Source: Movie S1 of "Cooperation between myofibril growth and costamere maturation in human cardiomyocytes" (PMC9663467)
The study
The authors use cardiomyocytes derived from human induced pluripotent stem cells (WTC line with mEGFP-tagged ACTN2) to study costameres, the muscle-specific cell adhesions, and myofibrils after seeding. In one part, cells are grown for 48 h on polyacrylamide hydrogels of 10 or 40 kPa and examined by traction force microscopy.

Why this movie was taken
It is an example of the raw recording for traction force microscopy. Fluorescent microbeads are dispersed in the hydrogel as position markers and appear as bright dots on a dark field (330 nm excitation); the cell itself is not labelled in this channel. There is a single greyscale panel. Which gel stiffness is shown is not stated. The printed clock runs from 0.00 to 2.55 s over 52 frames, about 0.05 s apart (the methods give 18 frames per second). A white scale bar is drawn, but its length is not given.

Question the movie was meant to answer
What do the bead positions show over time about mechanical action of the cell on the gel, and where and when, if at all, do they change?

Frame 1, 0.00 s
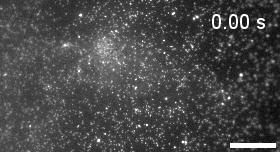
A human iPSC-derived cardiomyocyte adheres to a soft polyacrylamide gel, and the gel's embedded beads act as its strain gauge. In such cells, an action potential lets calcium in and triggers more release from the sarcoplasmic reticulum. Calcium binding to troponin then frees actin for myosin, and sarcomeres anchored at α-actinin-2 Z-discs shorten. Costameres, through integrins and linkers such as vinculin and talin, pass that force sideways to the matrix coating, so the gel should be drawn inward under the cell and spring back elastically as calcium is cleared. A beat typically lasts some hundreds of milliseconds, so a 2.55 s record could catch one or a few, or fall within a pause.

The cell itself is unlabelled here, so its outline and sarcomeres cannot be read. The beads are dense and sharp through the middle of the field, with a diffuse glow around one crowded patch that might mark the cell body, though out-of-focus beads or uneven illumination could also produce it. Toward one side beads blur, probably because the gel surface leaves the focal plane, so small displacements there will be harder to trust. One frame cannot show whether the cell is relaxed or contracting; it only sets the positions against which later displacement will be measured.

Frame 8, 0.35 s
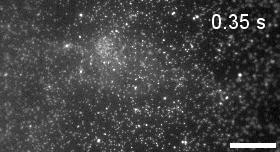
The cardiomyocyte contracts, pulls the gel inward from both ends, and by 0.35 s has already begun to let go. Beads on the outer side of the crowded patch (the near end) move toward the centre, while the group at the far end moves the opposite way to meet them. At the peak, the gel between the two zones of largest displacement is about 4% shorter. Beads well above and below this axis move only about a tenth as much and partly outward, as expected of a nearly incompressible gel squeezed along one axis. Opposed motion rules out stage drift and fits a force dipole from an elongated cell with aligned myofibrils. Much of the glow lies between the converging ends, making a cell there more plausible.

The gel is at rest through 0.05 s and begins to shift by 0.10 s. Over 90% of the displacement is complete by 0.20 s and the peak comes at 0.25 s, so the cell was relaxed at the start. Both ends rise together within a frame, which fits synchronous calcium release and cross-bridge cycling, with force probably concentrated in adhesions near the cell ends. There is no plateau: both ends have given back about a fifth of the pull by 0.35 s, so tension is already falling, probably as calcium starts to leave troponin.

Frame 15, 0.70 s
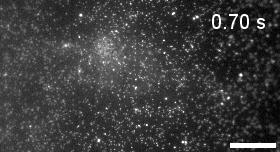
The cardiomyocyte relaxes, and the gel springs back outward from both ends. Far-end beads move away from the centre, and those on the outer side of the crowded patch retreat the other way, reversing the earlier pull. Beads well above and below the axis shift very little, and gel just beyond the patch toward the far end hardly moves, as expected near the balance point of a force dipole.

The return is gradual and smooth: about half of the peak displacement remains at 0.50 s and about a quarter at 0.70 s. The remaining displacement halves roughly every 0.2 s at both ends, so this looks like one continuous decay rather than a quick recoil followed by a separate tail. Relaxation is much slower than the roughly 0.1 s rise. Since polyacrylamide is largely elastic, the slow return probably reflects falling cell tension as SERCA and sodium–calcium exchange clear calcium and cross-bridges detach; in other work, calcium signals of iPSC-derived cardiomyocytes decline more slowly than those of adult cells (PMC5808345). The cell still pulls measurably at 0.70 s.

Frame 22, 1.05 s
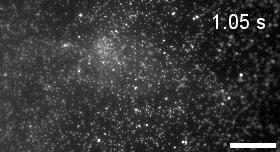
The cardiomyocyte finishes relaxing and then rests, with no new contraction. The last quarter of the pull is released in this interval: far-end beads move farther outward while those on the outer side of the crowded patch move the opposite way, so this is a two-ended release rather than drift of the whole gel. About 5% of the peak displacement remains at 0.95 s and almost none from 1.00 s, when the beads are back where they started.

Underneath, calcium has probably fallen far enough for troponin–tropomyosin to block most myosin binding again, leaving sarcomeres near resting length. The beads report only change from the start, so any constant resting tension carried by the adhesions stays hidden without a cell-free reference.

With the first pull starting near 0.10 s and none following by 1.05 s, the beat interval exceeds about 0.95 s, whether the cell is paced or spontaneous.

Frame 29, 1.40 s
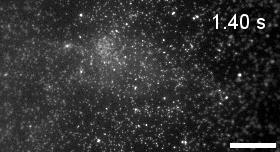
The cardiomyocyte beats a second time, pulling the gel inward along the same axis as before. Far-end beads move toward the centre, while those on the outer side of the crowded patch shift to meet them. Beads well above and below the axis again move only about a tenth as much, so this is again a two-ended pull.

The gel rests through 1.15 s, takes a first small step at 1.20 s, is halfway in by 1.25 s and peaks at 1.35 s, with only a trace of recoil by 1.40 s. This abrupt rise from quiet suggests a new action potential and synchronous calcium release rather than slowly building tension.

The second pull matches the first in peak size to within about 1% and has nearly the same displacement pattern, which suggests that the same aligned myofibrils and end adhesions are loaded again. Onsets lie about 1.1 s apart, or about 54 beats per minute by the printed clock. That is plausible for spontaneous beating, but one interval cannot establish regularity or exclude pacing.

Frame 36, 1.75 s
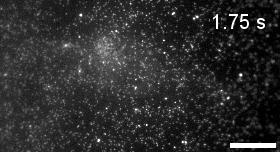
The cardiomyocyte relaxes from its second beat, and the gel recoils outward from both ends. Far-end beads move away from the centre, while those on the outer side of the crowded patch retreat the other way. Beads near the upper and lower edges scarcely move, and gel just beyond the patch toward the far end barely shifts, again marking the balance point of the pull.

Release is clear by 1.45 s, half complete by about 1.60 s, and about 30% of the pull remains at 1.75 s. This follows nearly the same course as the first relaxation at both ends, so calcium removal and cross-bridge detachment probably proceed alike in each beat.

At each end, displacement grows steadily from the balance point to a maximum some way out, then falls to about half near the edge of the field. The elastic gel spreads strain around the adhesions, so displacement alone cannot pin force to the cell ends; that needs a traction calculation. The cell is still pulling at 1.75 s, and no third pull has begun.

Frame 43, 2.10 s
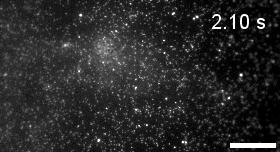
The cardiomyocyte completes its second relaxation and enters another short rest. Far-end beads move farther outward while those on the outer side of the crowded patch move the opposite way, releasing the last third of the pull. The steps shrink until beads hold nearly steady from about 2.05 s, within a few per cent of their starting positions. Beads near the upper and lower edges stay put, which argues against drift.

The late release resembles that of the first beat, probably as SERCA and sodium–calcium exchange remove the last activating calcium and the few remaining cross-bridges detach. From onset to quiet, each beat takes roughly 0.85 s of a cycle near 1.1 s, so the cell spends most of its time pulling or releasing and has only a brief mechanical rest.

No third contraction has begun by 2.10 s. This does not indicate a missed beat: if the earlier interval repeats, the next pull would be due around 2.3 s.

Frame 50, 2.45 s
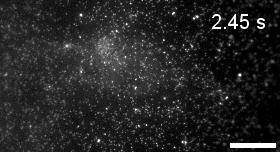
The cardiomyocyte starts its third beat, again shortening along the same axis. The gel is at rest through 2.25 s, takes a first small step at 2.30 s and has taken up most of the pull by 2.40 s, with a smaller further gain by 2.45 s. Far-end beads move toward the centre, while those on the outer side of the crowded patch move to meet them by a similar amount, as expected when a cell pulls on both ends with balanced forces. Beads near the upper and lower edges scarcely move.

The pull arrived when predicted, so two successive intervals are both about 1.1 s by the printed clock. That regularity fits a stable rhythm, either spontaneous pacemaking or external pacing, which the beads cannot separate. Gel that stays quiet and then moves within a few frames again suggests a triggered calcium release that activates many sarcomeres together. At 2.45 s displacement at both ends is still about a tenth below the earlier peaks, so this beat is either weaker or not yet complete. The beads had returned to within about 2% of peak displacement before this pull, which suggests that adhesions keep their grip between beats. No recoil is visible yet.

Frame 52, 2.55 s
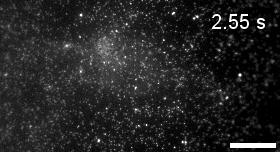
The cardiomyocyte peaks in its third contraction and begins to relax as the record ends. Beads hold still from 2.45 to 2.50 s. By 2.55 s those at the far end move outward and those on the outer side of the crowded patch move the opposite way, giving back about a tenth of the pull, while beads near the upper and lower edges stay almost fixed. Release about 0.25 s after onset matches the earlier beats. Calcium is probably starting to leave troponin, so cross-bridge detachment begins to outpace attachment.

The third peak is about a tenth smaller than the first two at both ends, and bead dimming is unlikely to explain it. Slightly less calcium release or ordinary beat-to-beat variation could do so; one weaker beat does not make a trend.

Across the record, then, the beads report two complete beats and a third cut off early in relaxation, each a rapid two-ended pull followed by slower elastic recoil, with about 1.1 s between onsets. Force size cannot be read without gel stiffness and scale.

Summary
A beating human iPSC-derived cardiomyocyte converts calcium-triggered sarcomere shortening into traction. α-Actinin-2 Z-discs anchor the myofibrils, and integrin-based adhesions carry their force to the gel, whose beads report the strain. The molecular steps are known from other work; only bead movement is visible here.

The cell was relaxed at the start. It began pulling near 0.10 s, took up over 90% of the displacement by 0.20 s and peaked at 0.25 s, shortening the gel between the two zones of largest displacement by about 4%. It began releasing at once, without a plateau. About half the pull remained at 0.50 s, a quarter at 0.70 s and almost none by 1.00 s, probably as calcium was cleared and cross-bridges detached. A second, equal contraction rose from about 1.20 s to a peak at 1.35 s, was half released by about 1.60 s and had settled by about 2.05 s. A third began by 2.30 s, peaked at 2.45–2.50 s about a tenth smaller, and was releasing at 2.55 s. Each time, the two ends drew together along the same axis within a frame of each other, and onsets lay about 1.1 s apart on the printed clock. If the 18 frames per second of the methods applies instead, all times would be about a tenth longer.

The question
The beads show that the cell rhythmically pulls the gel inward from two opposing ends and then lets it spring back. Displacement is strongest along one slightly oblique axis, near zero at a balance point between the ends, and about a tenth of its peak near the upper and lower edges, where part of it is outward, away from the axis. Opposed motion of the two ends means stage drift cannot explain it.

The movie answers where and when clearly: compare rest at 0.00 and 2.10 s with pulling at 0.25, 1.40 and 2.45 s, and partial recovery at 0.70 and 1.75 s. It answers mechanical strength only partly. Force needs the gel stiffness, scale and a traction calculation, and constant resting tension needs a cell-free reference.

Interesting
First, relaxation takes more than four times as long as the rise (about 0.55 s against 0.12 s, between 10 and 90% of peak), leaving only a short rest. The asymmetry is well supported; its cause is not. Calcium signals of iPSC-derived cardiomyocytes decline more slowly than in adult cells (PMC5808345), whereas, once calcium is removed, myofibrils of embryonic stem cell-derived cardiomyocytes relax no more slowly than adult ones at 15 °C (PMC5780405). Slow calcium removal is therefore the likelier guess. Imaging calcium alongside the beads, with SERCA or myosin inhibitors, would test it.

Second, beads return to within a few per cent of the peak displacement from their starting positions after each of the two complete beats. Adhesions probably hold without lasting slip, though a very small slip would be missed. The third pull is about a tenth weaker at both ends, which points to less force in that beat rather than one failing adhesion. I am moderately confident; longer recordings with labelled vinculin or talin, ending with cell removal, would test grip and reveal resting tension.

Third, the balance point lies beyond the crowded patch toward the far end, so the patch does not mark the mechanical centre. A single elongated cell is the best reading: the study describes this movie as one cell, and its force map with matching clock times draws one outline around both pulling zones. A companion ACTN2 recording with similar framing shows one spindle-shaped cell with myofibrils along this axis. It is probably the same cell, but that is not stated. That cell beats about every 0.9 s on its own clock; if it is the same cell imaged at the same rate, the rhythm changed between recordings, which would favour spontaneous beating over fixed pacing. Confidence in that last point is low.

